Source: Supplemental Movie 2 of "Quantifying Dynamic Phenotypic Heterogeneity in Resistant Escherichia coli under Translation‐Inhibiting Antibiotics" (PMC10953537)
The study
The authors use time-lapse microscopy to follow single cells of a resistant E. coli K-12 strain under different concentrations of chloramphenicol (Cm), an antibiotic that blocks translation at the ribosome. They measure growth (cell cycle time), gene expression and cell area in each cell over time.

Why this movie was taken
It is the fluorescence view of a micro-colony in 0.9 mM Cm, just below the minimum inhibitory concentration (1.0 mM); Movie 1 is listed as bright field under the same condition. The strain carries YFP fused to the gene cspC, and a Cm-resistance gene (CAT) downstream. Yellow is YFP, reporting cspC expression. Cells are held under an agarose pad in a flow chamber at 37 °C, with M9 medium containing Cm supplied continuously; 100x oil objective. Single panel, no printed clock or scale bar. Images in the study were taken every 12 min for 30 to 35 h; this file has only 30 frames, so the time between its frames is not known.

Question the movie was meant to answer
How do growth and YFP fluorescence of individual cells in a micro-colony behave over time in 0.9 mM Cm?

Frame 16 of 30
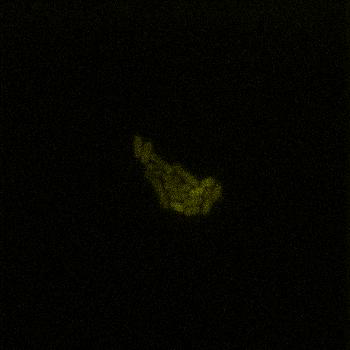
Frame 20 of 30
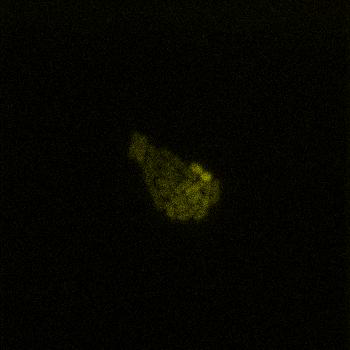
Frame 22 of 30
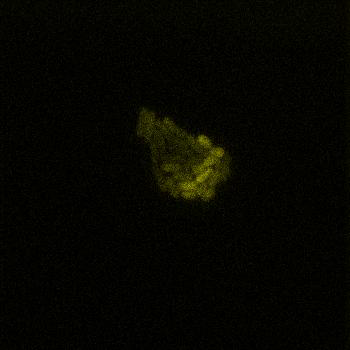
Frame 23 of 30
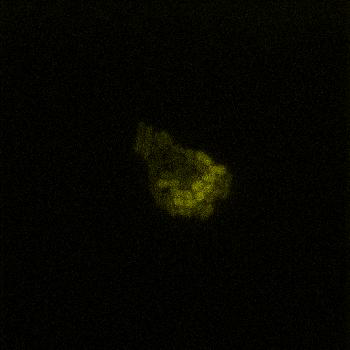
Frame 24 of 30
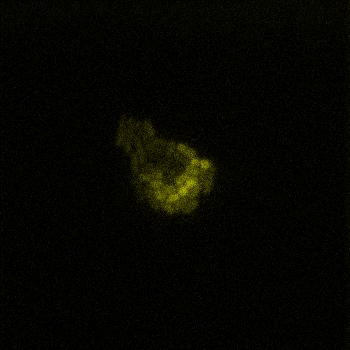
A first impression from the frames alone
Reporter level appears to go with division state: bright cells are short and divided, while a dim cell elongates without dividing. From the frames and notes: late bright bodies are short, about half the founder's length, and the matching bright-field movie resolves them as separate rods. The outermost dim free-end rod lengthens by about 75% from frame 16 to 30 without dividing. From established knowledge: E. coli division depends on accumulating division proteins such as FtsZ, and partial translation inhibition can separate division from growth. Inference: the colony may hold two growth modes near the MIC, small dividing cells with high CspC-YFP and elongating cells with low CspC-YFP and delayed division. A cell area average would mix them, and a dim cell would read as a long cell cycle although it is growing. The weak point is that only one dim rod has been measured.

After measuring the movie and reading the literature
Bright bacteria are short, dim ones long
In one colony just below the lethal dose of chloramphenicol, bacteria making more of the resistance-linked yellow reporter tend to be shorter, a link the authors already tabulated; two of three long dim rods followed still divided.

What went against the finding comes first. Of three long dim rods that could be followed, two divide: the free-end neighbour around frames 25-26 and the long edge rod by frames 22-24. Only the outermost rod stays whole, so 'a dim cell elongates without dividing' is one cell in three. In Movie 6, ten rods show no link between length and brightness. And full lineage tracking, the test the claim really needs, cannot be done here because late inner cells are not resolved.

The correlation itself is real in this colony. Movie 1 shows the same cells in bright field. In 26 rods at frame 24 and 26 at frame 28, length falls as YFP rises (rho about -0.8; brighter half 13-15 px, dimmer half about 23 px). Because the late middle is blurred, I repeated it on edge rods alone: rho -0.64 and -0.72. Removing the free-end and long-edge rods gives -0.57 and -0.64. So focus and that family add to the effect but do not create it. There are exceptions: 3 of 13 and 2 of 13 dimmer rods are 15 px or shorter. Marking was not blind and the cells are related. Movie 5 agrees (20 rods, rho -0.64).

Growth was measured in one cell of each kind. The dim outer rod lengthens from 25.8 to 38.2 px over frames 18-30, about 0.035 per frame in frames 19-28, against about 0.08 for one moderately bright cell. This fits a graded slowing with larger size, not a proven separate growth mode. Cause is untested: neither CAT nor FtsZ was imaged.

The source paper already reports the main result. It states that smaller cells are brighter with shorter cycles and larger cells dimmer with longer cycles, more so at higher dose, and tabulates it: 94 area units at 119.8 RFU against 190 at 108.6 RFU in 0.9 mM. It also shows that the rule is loose, with bright long-cycle and dim short-cycle cells. Its explanations are dilution and ribosome inhibition with feedback.

Left over is a caution. Growth rate in the paper means cycle time, so cells that elongate but divide late would count as slow. PMC9090333 follows elongation under chloramphenicol as CAT is lost, and PMC7553314 models drug effects on size through a division protein. The caution here rests on one dim rod, one brighter cell and two dim divisions. I score the finding as in the source paper, with low interest.

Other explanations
(1) Two distinct growth modes with a division block in dim cells: against, 2 of 3 long dim rods divided, lengths and YFP are continuous, the paper finds area nearly monostable. For, 1 of 3 did not divide. About 10%. 
(2) Dilution in larger cells, the paper's own reading: can contribute, but a roughly two-fold length difference cannot alone give an about eight-fold YFP range (17-136 and 24-184 grey levels). As main cause about 15%. 
(3) Focus: the late middle is blurred. The correlation persists in edge rods alone, so focus is not the whole cause. About 5%. 
(4) Shared lineage: free-end rods are probably relatives. Dropping them lowers rho from about -0.8 to about -0.6, so they contribute but do not make it; other kinship is not corrected. About 30% as a contributor. 
(5) Marking bias (dim neighbours read as one long rod, no blinding): small for the sharp edge rods in bright field, real for Movies 5 and 6. About 10%.

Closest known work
PMC10953537 (source, opened): nearest, same correlation on many trajectories; left over is only elongation rate separate from cycle time, and length at division. PMC9090333 (opened in passages): E. coli losing mCherry-CAT under chloramphenicol; generation time lengthens as CAT decays and elongation rate is followed; CAT is deleted, not naturally variable. PMC7553314 (opened in passages): model with data; chloramphenicol raises or lowers cell size depending on medium, through a division protein; population level. PMC6133276 (abstract opening only): below a critical FtsZ level cells cannot divide but stay metabolically active.

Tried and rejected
Outer-rod fit took the neighbour in frames 16-17; those values were not used. Bright-field colony area was unsteady (4110, 3521, 4761 in frames 16-18); not used. Movie 6 isolated objects merged into chains. Movie 6 rods gave no correlation (10 rods); kept as a negative result. 'Dim cells do not divide' rejected, 2 of 3 divided. Focus as sole cause rejected. My earlier draft gave a division length for bright cells (20-27 px) that rested on one cell, and a five- to eight-fold YFP range; the first is withdrawn, the second is about eight-fold in both frames. Not run: full lineage tracking and complete segmentation, since inner late cells cannot be resolved reliably.

